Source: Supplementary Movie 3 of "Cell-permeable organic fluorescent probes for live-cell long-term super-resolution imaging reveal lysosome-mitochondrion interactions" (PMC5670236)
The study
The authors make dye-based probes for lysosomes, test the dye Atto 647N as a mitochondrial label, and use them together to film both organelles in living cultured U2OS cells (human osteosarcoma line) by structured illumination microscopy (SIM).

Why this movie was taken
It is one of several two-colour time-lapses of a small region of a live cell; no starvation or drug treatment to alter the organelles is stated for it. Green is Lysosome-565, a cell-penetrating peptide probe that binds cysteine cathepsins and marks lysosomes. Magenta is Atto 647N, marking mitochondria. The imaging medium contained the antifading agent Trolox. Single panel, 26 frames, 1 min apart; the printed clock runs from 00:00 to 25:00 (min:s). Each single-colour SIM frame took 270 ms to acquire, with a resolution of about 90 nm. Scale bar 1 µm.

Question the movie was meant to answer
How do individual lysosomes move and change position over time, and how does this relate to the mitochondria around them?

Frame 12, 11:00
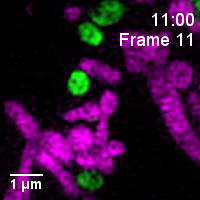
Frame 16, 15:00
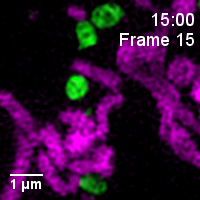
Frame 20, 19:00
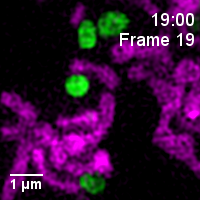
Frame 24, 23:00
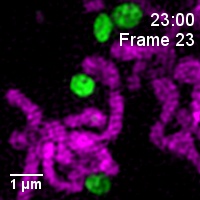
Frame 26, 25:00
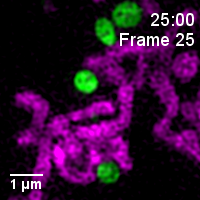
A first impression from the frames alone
Separate lysosomes and the tangle creep the same way for about eight minutes while the neighbouring mitochondrial network stays put. Seen: from 17:00 to 25:00 the edge pair and the lower lysosome each drift roughly 0.6 µm toward the neighbouring network, and the bright lysosome about 0.3 µm the same way. The tangle's outer fork also shifts inward. The network's round lobe and elbow show little or no matching shift, so stage drift alone cannot explain it. The notes describe these as separate local movements. Inference: a slow, graded cytoplasmic or cytoskeletal flow may carry lysosomes and mitochondria together, with the bright lysosome partly held back. Some apparent lysosome movement would then be movement of the surrounding cytoplasm. Distances are estimated by eye.

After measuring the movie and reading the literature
Organelles on one side creep the same way
In the last eight minutes of this one movie all four lysosomes and the six mitochondrial features tracked on the left creep the same way, by about a third to three quarters of a micrometre, towards a network on the right that moves much less; what drives it was not tested.

The claim needs tests this movie cannot give: labelled actin, microtubules and ER, the uncropped cell, and an inhibitor. The cause is therefore untested. What can be checked is the motion, in one eight-minute stretch of one movie.

The motion is there. From 17:00 to 25:00 all four lysosomes go rightward: the edge pair 0.62 and 0.53 um, the lower one 0.75 um, the bright one 0.32 um. The pair moves as one, so this is about three independent lysosomes. All six left-hand mitochondrial features tracked go the same way, from 0.28 to 0.68 um. Three anchors on the right-hand network average 0.08 um sideways and 0.10 um upward, although the round lobe moved 0.33 um upward, so it was not wholly still. Block tracking and half-field registration agree on the left-right contrast. Stage drift alone cannot explain it, and constant lysosome size argues against focus change.

Several measurements weaken the idea of one smooth flow. Most of the left-hand shift falls in the last three minutes. Minute-by-minute steps are mostly uncorrelated between separate lysosomes. Lysosomes also line up in two of eleven earlier windows, and left-right relative motion reached about two thirds of this size earlier. A linear deformation fitted to mitochondria alone gives the right direction for the lysosomes but misses their sideways shifts by 0.1-0.3 um and explains little of the vertical motion.

The best reading is slow local deformation of the cell carrying its contents, with individual movement on top; I put it at 55%, with chance alignment the main rival at 25%. The bright lysosome moves about as far as the mitochondrion it touches (0.32 against 0.28 um) and roughly in step with it, which fits docking. That is one lysosome, and restraint is inferred.

Repetition is weak. Of two other movies measured, Movie 6 shows a comparable graded shift, with some poor tracks and organelles that go their own way; Movie 4 shows a shift of everything, where stage drift is possible.

The source paper reads this movie as a lysosome slowing and adhering to a mitochondrion. Fig. 3a contains the late stills but neither figure nor text mentions collective creep. The nearest known result is co-movement of mitochondria, acidic organelles and cytoskeleton as a deforming gel in frog egg extract. What remains new is a single unperturbed human-cell example. Its use is as a caution: here, part of a lysosome's apparent travel over minutes may be movement of its surroundings.

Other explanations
1. Chance alignment of separately moving organelles, picked after viewing (about 25%): for, about three independent lysosomes, uncorrelated minute steps, aligned windows elsewhere; against, six mitochondrial features and edge fragments share the direction and the right anchors do not. 2. The tangle or another mitochondrion moves by itself and drags what touches it (about 12%): for, the bright and lower lysosomes abut mitochondria and the bright one steps with its neighbour; against, the edge pair is not visibly joined to the tangle. 3. Stage or whole-cell drift alone (about 5%): for, both halves share a downward drift of 14-20 px before frame 18; against, the right half has only about a quarter of the late left-hand shift. 4. Focus change or channel misregistration (about 3%): against, bright lysosome area 529-550 px and intensity 142-147 over frames 18-26, and both colours move alike.

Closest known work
Nearest, opened: PMC7759381 (passages): mitochondria, acidic organelles, ER, microtubules and F-actin co-move as one gel that deforms locally, with co-movement breaking down at small scales. Same: lysosome-like organelles and mitochondria moving together in a non-rigid field. Different: frog egg extract, aster movement, cytoskeleton imaged and perturbed. What is left as new is only one unperturbed U2OS example at about 90 nm resolution, without cause. PMC11094012 (review, passages): organelles could be combed back by actin flow without anchoring; hypothetical, no such measurement. PMC10008531 (passages): cytoskeletal jitter passed to mitochondria; no lysosomes. PMC13015778 (passages): model of cargo co-migrating with moving microtubules. PMC8774281 (abstract only): lysosome track statistics and co-movement with nanoparticles. PMC5670236 (source, opened): lysosome-mitochondrion adhesion, not collective creep.

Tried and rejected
Pure stage drift (right half nearly still sideways); focus change (constant lysosome size); smooth affine flow as the full account (residuals 0.1-0.3 um); minute-scale coupling among all lysosomes (not found in a check, where the same measure recovers the touching edge pair at 0.79-0.82); uniqueness of the stretch (earlier windows reach two thirds of its relative motion). Rod tracks rejected for sliding.

